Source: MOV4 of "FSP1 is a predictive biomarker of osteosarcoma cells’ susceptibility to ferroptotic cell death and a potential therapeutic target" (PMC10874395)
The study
The authors compare three human osteosarcoma cell lines, U2OS, MG63 and HOS, for their sensitivity to ferroptosis, an iron-dependent cell death driven by lipid peroxides, and ask whether it relates to mesenchymal features such as marker expression, migration and invasion.

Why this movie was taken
It is one of six time-lapse movies (MOV1-6) of the scratch wound assay. Cells were grown to full confluence in a 6-well plate, and the layer was scratched through the centre with a p200 plastic tip. No drug treatment is described for this assay. The file does not name the cell line; it is one of the three, possibly MG63 from the movie order, but this is unsure. Single grey-scale transmitted-light view with black side borders, no fluorescent marker, taken on a Leica THUNDER imager. The paper states imaging every 30 min over 24 h, but this file has only 16 frames, so the time per frame is uncertain. No clock or scale bar is visible in the frames seen.

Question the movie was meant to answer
How do the cells at the two wound edges behave over time, and how much of the cell-free area, if any, do they come to cover?

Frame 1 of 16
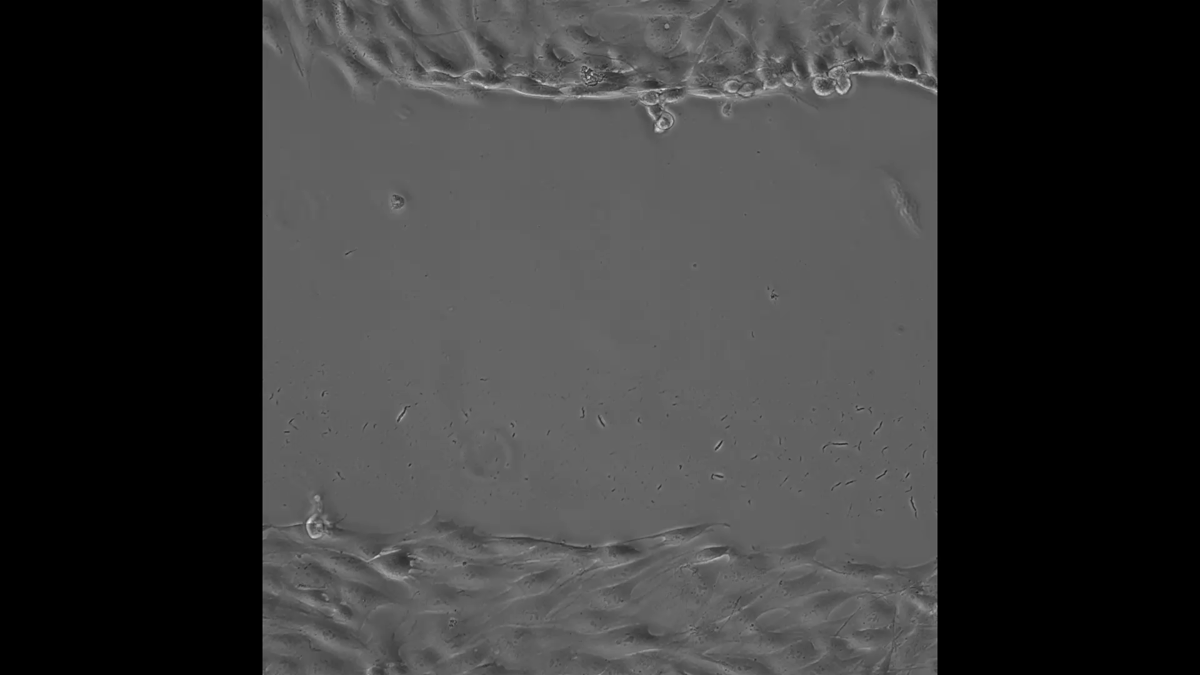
Two confluent sheets of human osteosarcoma cells face each other across a strip the pipette tip has just scraped bare. In a full layer, contact with neighbours on every side limits each cell's movement. A cell at a new edge has lost that contact on one side. In other mesenchymal cells, this lets Rac-driven actin polymerisation push a lamellipodium into the open space, where integrins grip the substrate and myosin pulls the body forward. The assay asks how well these cells do this, as one measure of their mesenchymal character.

For now the gap is almost empty and spans well over half the field. The lower sheet is flat and well spread, its spindle-shaped cells lying mostly along the edge, with only a few short pointed protrusions. The upper margin is compacted into a thick, refractile rim with rounded cells attached, probably because the tip pushed up or detached the sheet there; these cells may be injured or only loosely attached. At one end of that rim, cells already extend thin processes outward. One elongated cell lies isolated in the gap, either spared or reattached. The small dark rods near the lower edge are probably scraping residue or marks in the plastic, though a single frame cannot settle this.

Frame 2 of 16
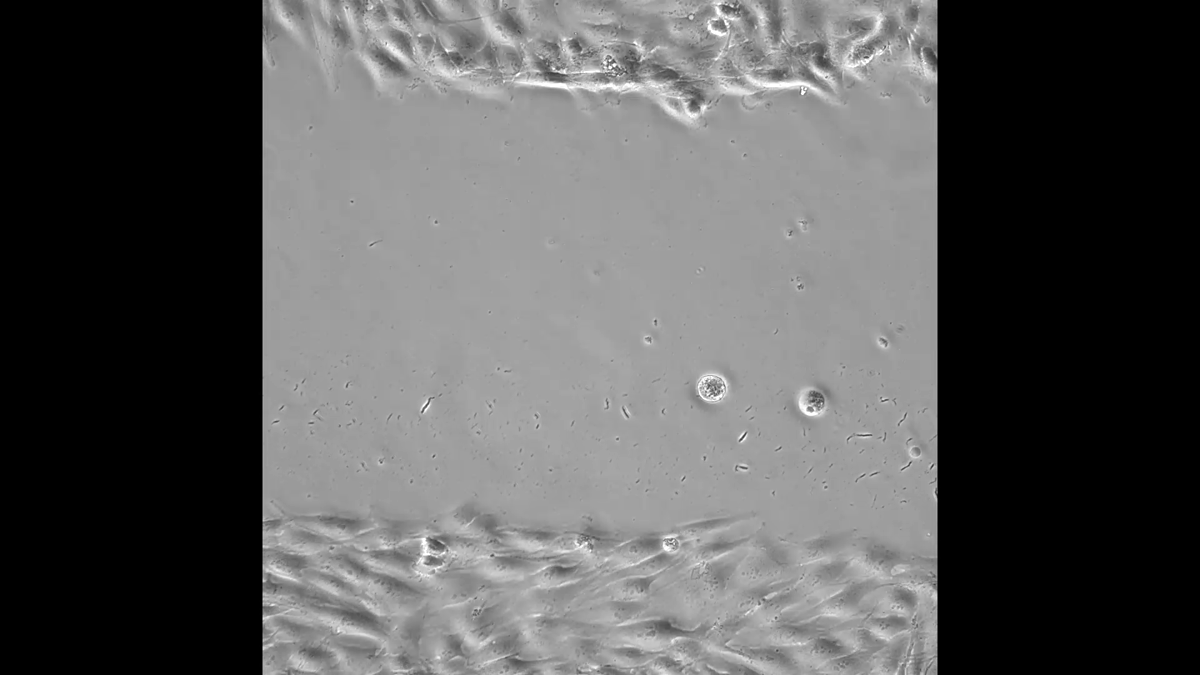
The upper sheet is recovering from the scrape before either side really closes the gap. Its compacted rim has loosened: the rounded cells along it have mostly flattened or gone, the hanging clump has become a tapered cell anchored to the edge, and broad thin margins now extend onto the plastic. Probably the surviving cells are remaking integrin adhesions and spreading by actin polymerisation, so this is re-spreading more than migration. The lower edge shows little net advance once the shift of the whole view is allowed for.

Just behind the lower edge, a contracted cell with retraction fibres has given way to two compact cells side by side, probably daughters of a division, although two contracted neighbours could look alike. The isolated cell in the gap is gone, and two round, granular cells have appeared there, probably detached and possibly dying; their origin is unclear. The small rods kept their arrangement, supporting residue stuck to the plastic or marks in it.

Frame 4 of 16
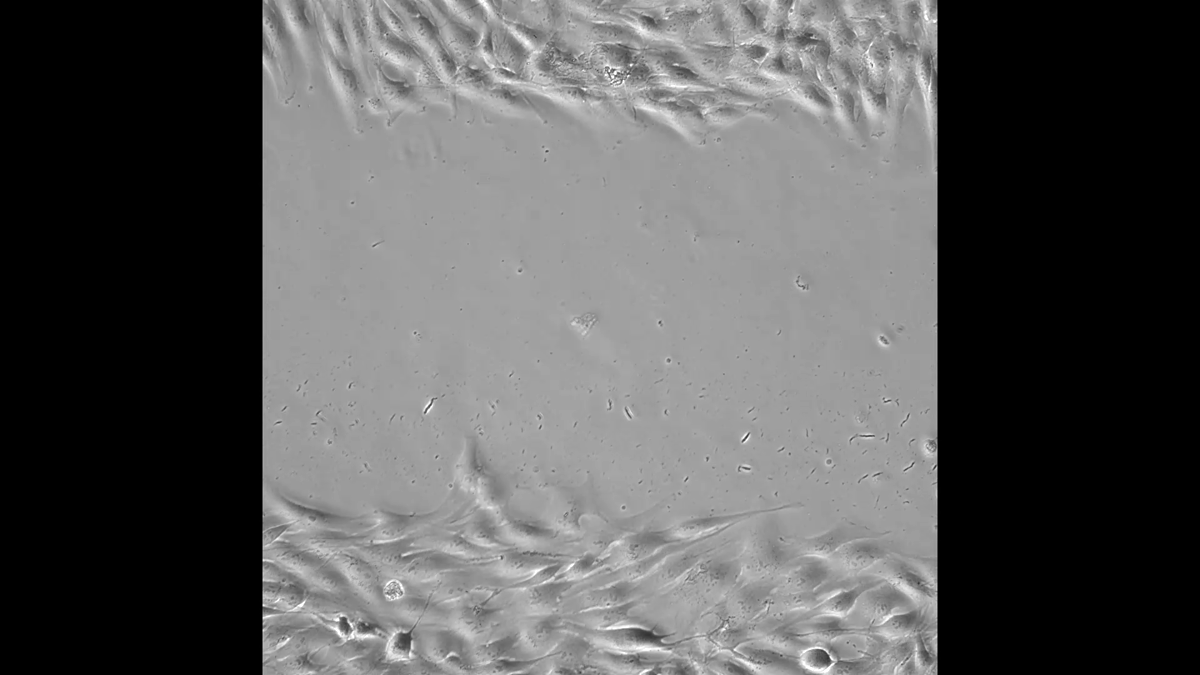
Both sheets are now moving into the gap, and the front has become uneven. Against the stationary rods, which serve as fixed landmarks, one cell at the lower edge has polarised outward into a tapered point, then advanced with others stretched out at its base. A neighbour is spreading a thin, broad lamella, while much of that edge has barely moved. The cell in front resembles the leader cells of other migrating sheets, but its followers may simply be responding to the same free space.

The upper cells have flattened the remaining thick rim. Those at its two ends have turned to point into the gap, so spreading there is giving way to directed migration, while the middle cells still lie along the edge.

The compact pair flattened back into the sheet, which fits daughters respreading after division. Other cells have rounded deeper in the lower sheet, some keeping thin processes, possibly to divide. The two granular cells left the gap without spreading, supporting the idea that they were detached.

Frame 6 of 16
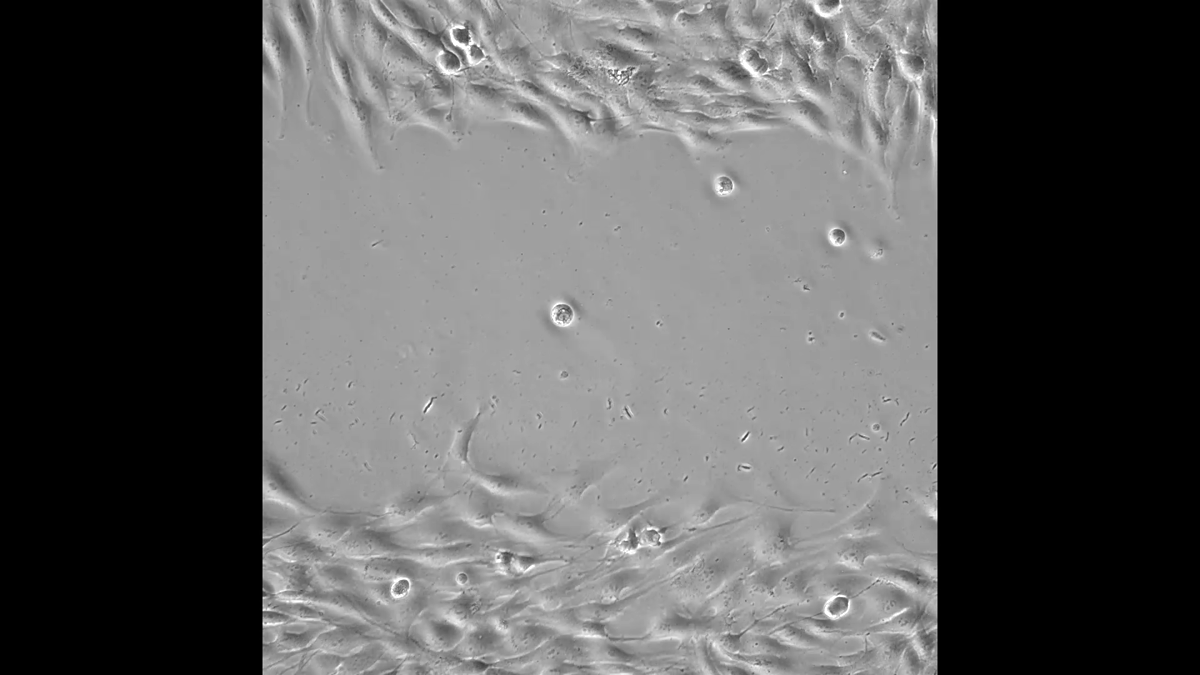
Both sheets keep advancing, led by a few polarised cells rather than by a uniform front. Measured against the stationary rods, the lower leading cell pushed its tip forward early in the interval, then paused while its link to the followers thinned to a strand. It may be starting to break away, as weak cell-cell adhesion allows in mesenchymal cells. At the upper margin, the cells pointing into the gap extended furthest; one mid-edge cell now points outward too, while others still lie along the edge. Most of the gap remains bare.

Several upper cells have newly rounded, including a closely joined pair, probably in division. In the lower sheet, bright, irregular pairs could be late division or blebbing, dying cells. Most earlier rounded cells there were transient, but one granular cell has stayed rounded throughout; for that cell, death or poor attachment is likelier than the division I suggested. The round cells in the gap show no spreading and probably drifted in, so they do not count as closure.

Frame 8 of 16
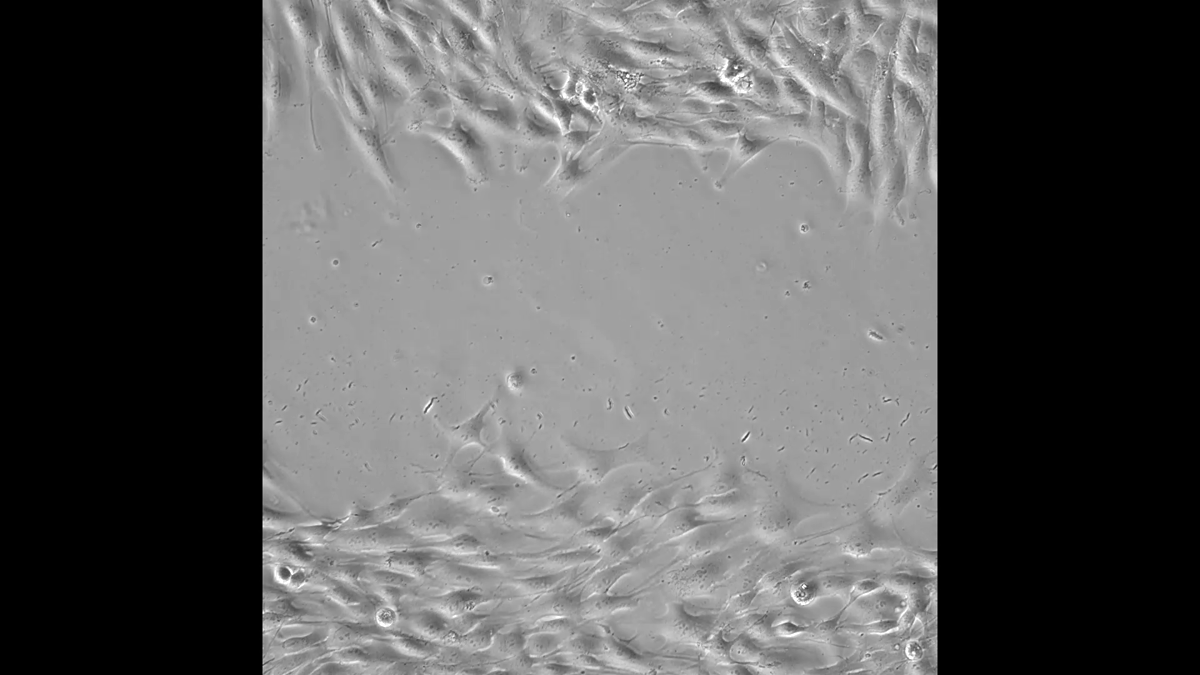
The front keeps advancing by recruiting more cells, not by one leader pulling away. The lower leading cell has changed from a single spindle into a branched cell with competing arms, so its tip gains little ground. It remains tethered by several strands, so the breakaway I suggested has not happened. Beside it, broad thin lamellae spread into the gap, probably driven by branched actin. Nearby edge cells contracted, then flattened again, with little net advance.

At the upper margin, cells near one end and mid-edge lengthen outward, while cells near the other end fill in behind tips already extended. A joined rounded pair, probably daughters of a division, appeared mid-edge with a thin margin already spread in front of it. A rounded pair still lies just behind the outward-pointing cell now there, so that front cell need not be a daughter.

The bright pairs in the lower sheet flattened away, favouring division over death. The persistent granular cell, if the same one, has shifted, which fits loose attachment. Floating round cells still have not spread, and much of the gap remains bare.

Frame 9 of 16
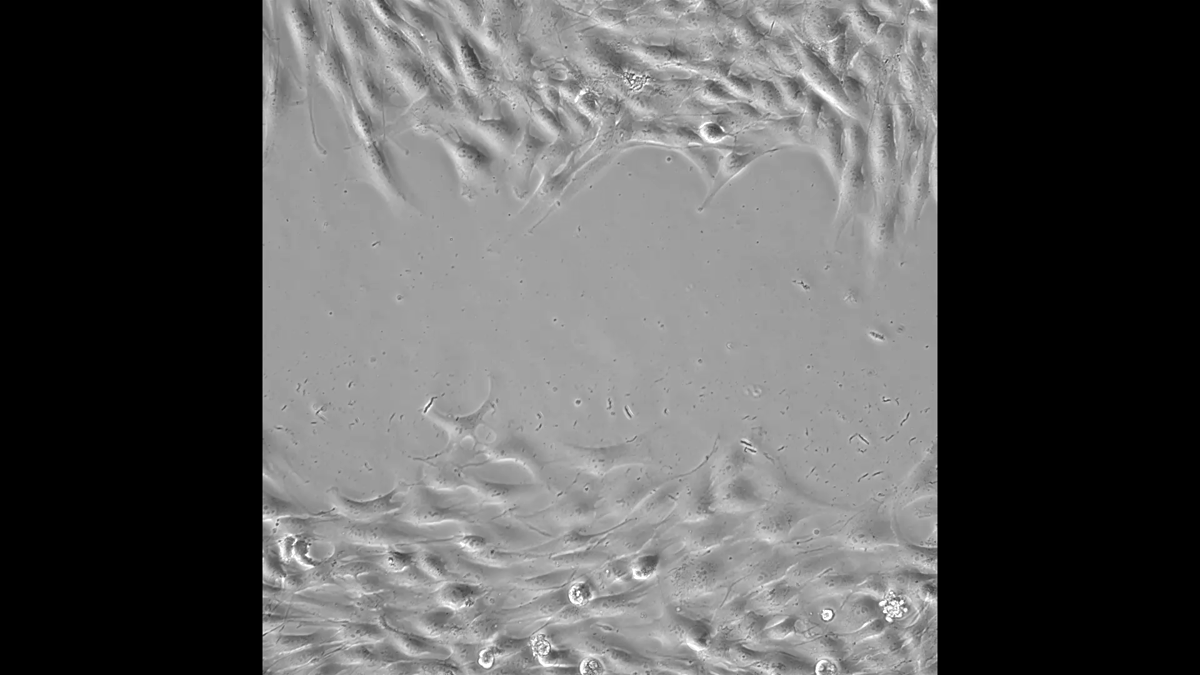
The upper sheet is now advancing by lengthening cells that already point outward: one mid-edge cell sends long, thin processes well into the gap, and cells at both ends also gain ground. Between them the margin hangs in concave arcs, probably actomyosin tension spanning sparse adhesions.

The lower leading cell widens its left arm up to a rod and bends the other into a thin curve, with little net advance. The bright neighbour beside it has flattened, with a bare window behind it, while broad lamellae farther along keep spreading. Two rods near one lamella have changed position and angle, favouring loose residue over marks in the plastic, so only the unmoved rods are safe landmarks.

More lower-sheet cells are rounded, probably a mix of division and death. One has become a grape-like cluster, resembling apoptotic fragmentation; a joined pair now carries a large clear bleb, probably injury, though its fate is unclear. Floating cells left the gap, most of which stays bare.

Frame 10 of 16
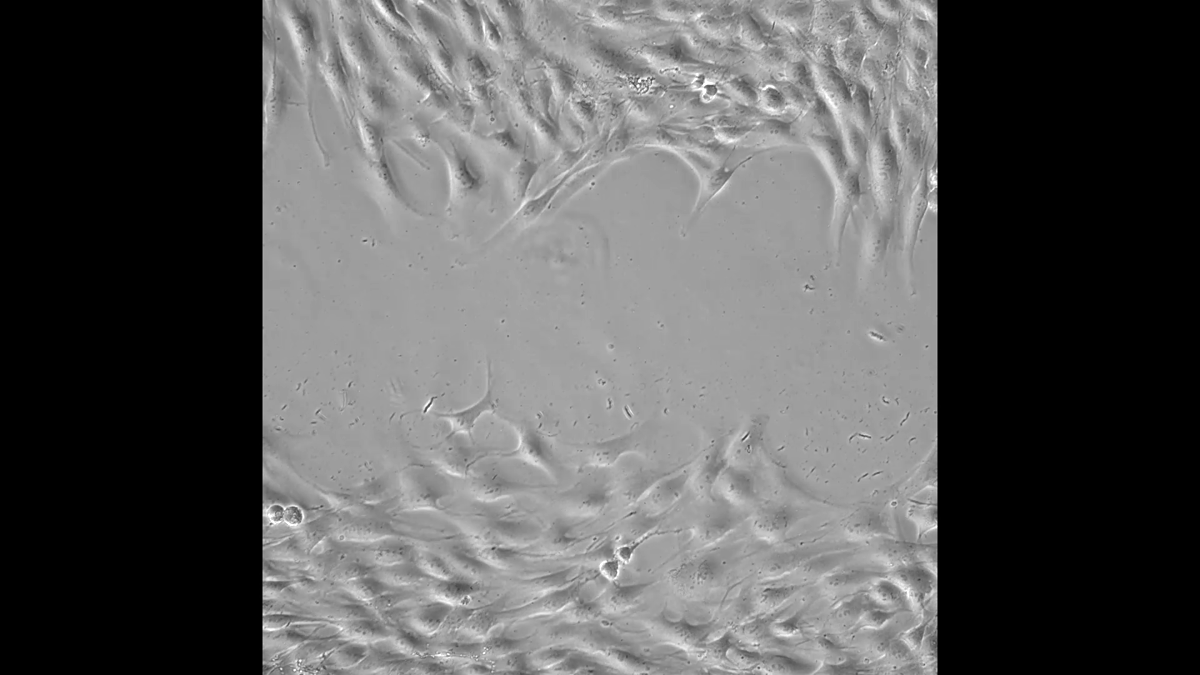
The upper front is now pulling cell bodies into space that its protrusions had already claimed. The mid-edge cell has narrowed into a spindle, and its body sits well forward along the line of last frame's processes, while its faint tip gains less. Such a step is probably myosin contraction against adhesions near the front. Its outward-pointing neighbour and the cells nearest the other end push their tips farther into the gap. At the opposite end, a bare window has opened between two cells, suggesting weak cohesion.

The lower leading cell has straightened its curved arm outward with a small gain, while a neighbour has contracted into a polarised cell joined to it by a strand. Farther along, a lamella now reaches around the displaced rods, supporting loose residue.

Most of the lower sheet's rounded cells are gone, including the grape-like cluster, which probably detached; the others may have flattened or floated off. Two new joined pairs look like daughters of division. A smooth pair near the earlier blebbed one may be the same cells, which would weaken my injury reading.

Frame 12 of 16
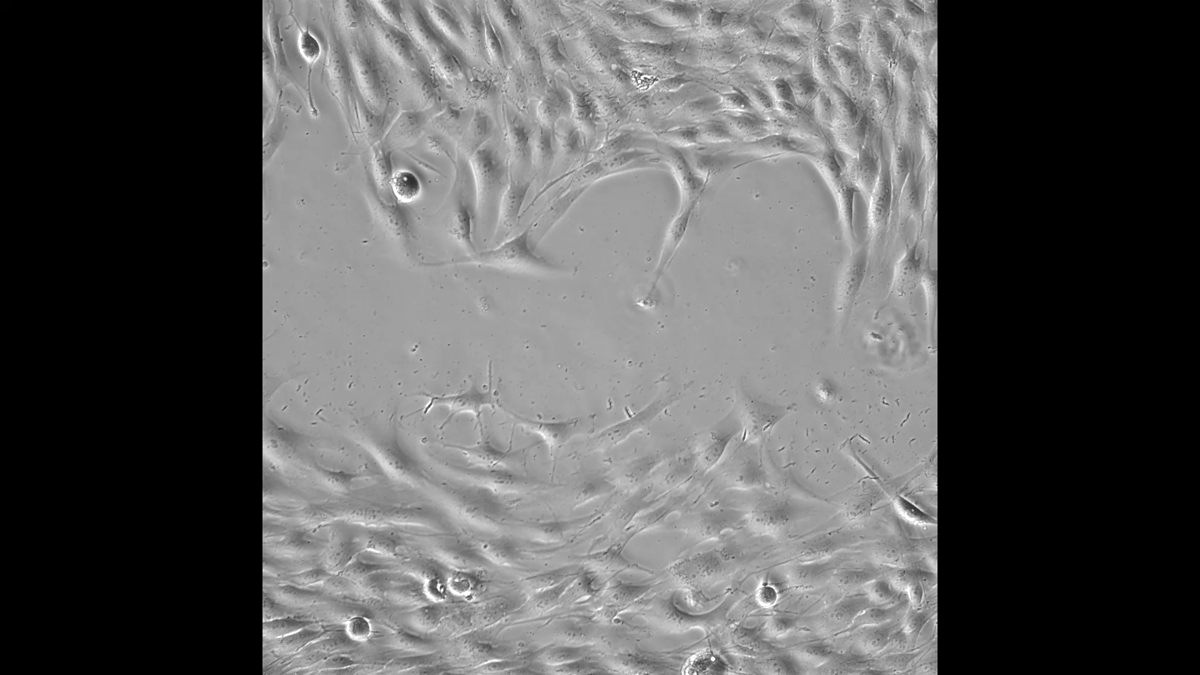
The upper front is now advancing as short chains, with followers filling in behind outward-pointing cells. The mid-edge spindle broadened into a triangle, then turned sideways: its body sits farther into the gap but its new arms run along the gap, one reaching the neighbouring protruding cell, while long strands still tie it to the sheet. Probably a new protrusion outcompeted the old front. The other mid-edge cell carried its body well outward, with another cell stretched out behind it. Nearer the end, an edge cell pulled its tip back, then re-extended until it met the cell ahead. At the opposite end, a cell retracted its long process and contracted, so the gains are not uniform.

The lower leader moved its body slightly forward without extending its tip. Cells beside it advanced more: thin lamellae pushed past unmoved rods, and one concave stretch filled in. Both joined pairs are gone, consistent with respreading daughters, although I cannot trace them. New rounded cells are of uncertain fate. Wide bare arcs remain.

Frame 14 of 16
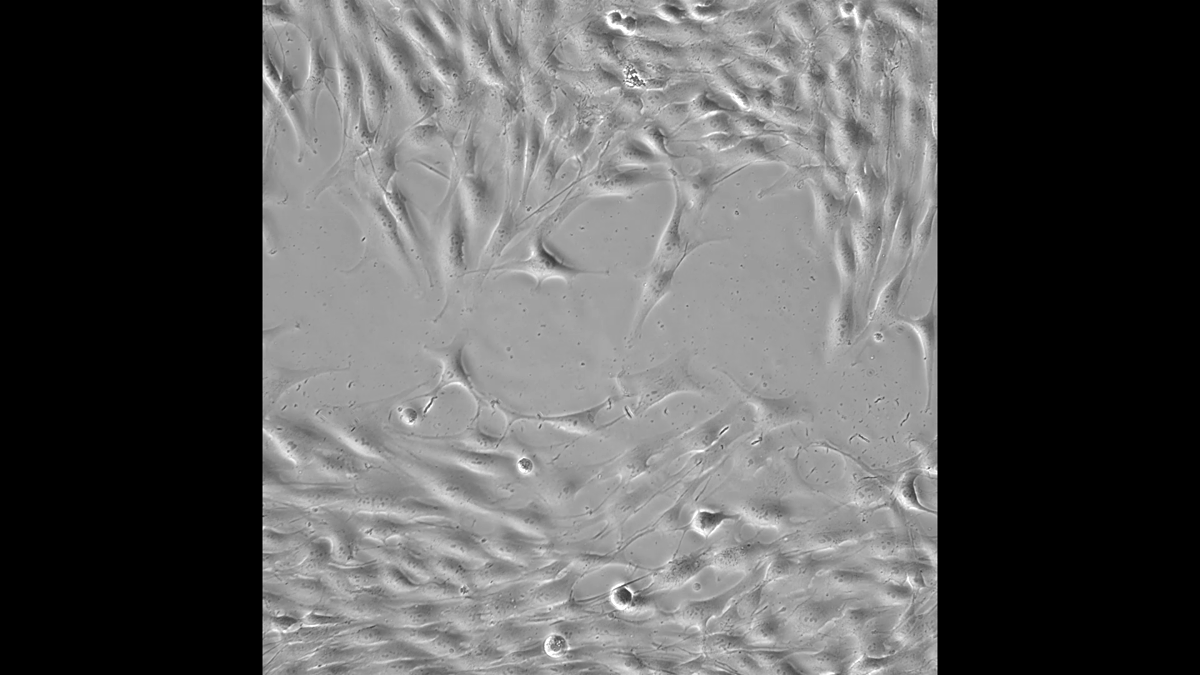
The sheets are now close to meeting at one point, because the lower leading cell has finally moved its body. It first broadened at its front, then shifted outward in the later part of the interval, leaving a bare window spanned by stretched strands. One strand still runs to the unmoved rod, so rear adhesions are probably releasing slowly. A thin process from the upper edge now ends just short of its tip, but I see no contact. Beside it, a neighbour is drawn out along the edge, while a broad lamella spreads past the rods.

The upper chains lengthen further: the mid-edge leader and its follower both gain ground, and the follower sends out a side arm. Cells at one end carry their bodies into claimed space, and a new protrusion enters an arc. The triangular cell moves mostly sideways. At the opposite end, the contracted cell has respread, so its retraction was temporary. A large rounded cell nearby has also gone, and two slim spindles now lie at its place; spread cells already flanked it, so these need not be daughters, and it may have respread or floated off. Bright clusters that briefly appeared in the lower sheet are gone, their fate unclear.

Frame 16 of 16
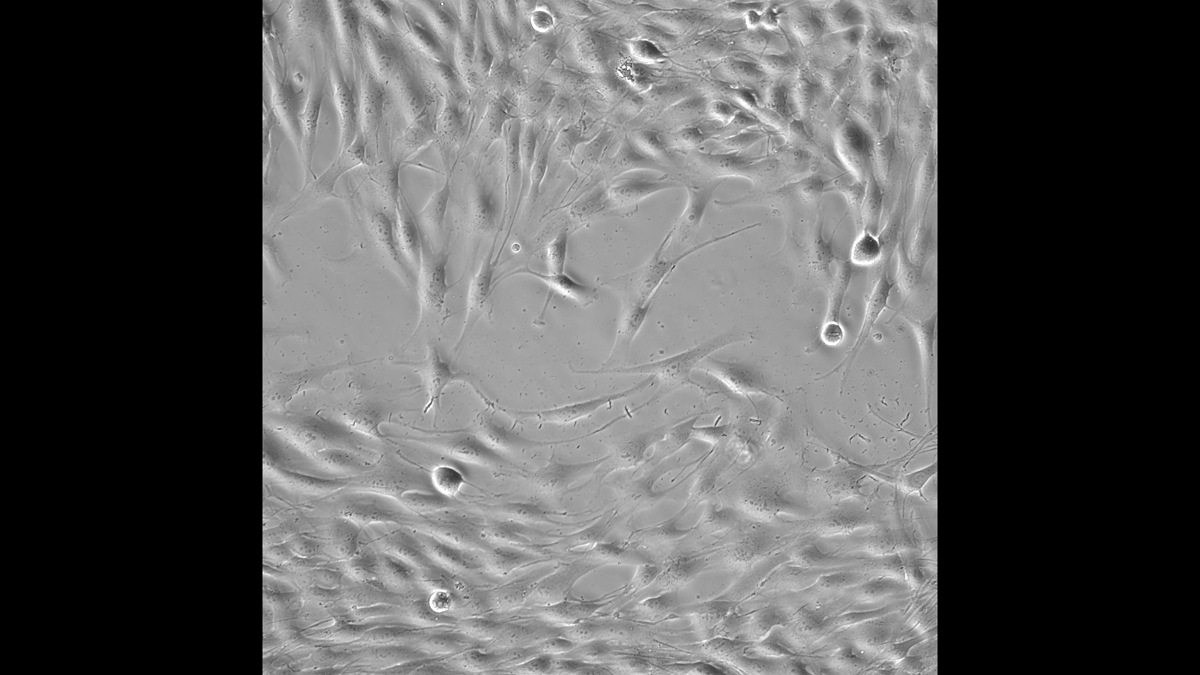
The two sheets have now met at one point, mainly because upper cells carried their bodies and processes toward the lower leading cell, which shifted mostly sideways. Their processes now touch or overlap its tip, though these frames cannot show whether adhesions have formed. The mid-edge leader reaches the long arm of a lower cell whose broad lamella has narrowed into a spindle, perhaps a second contact, while its follower lengthens its side arm.

The triangular cell contracted into a compact pair, then two separate cells spread out in its place: strong evidence of division at the front. At the far end, a leading cell rounded up and stayed round; a dark band across it could be a metaphase plate, suggesting mitosis that temporarily halts migration. Another rounded behind it.

Wide bare areas remain as the movie ends, so closure is partial and uneven, and division contributes cells to it alongside migration.

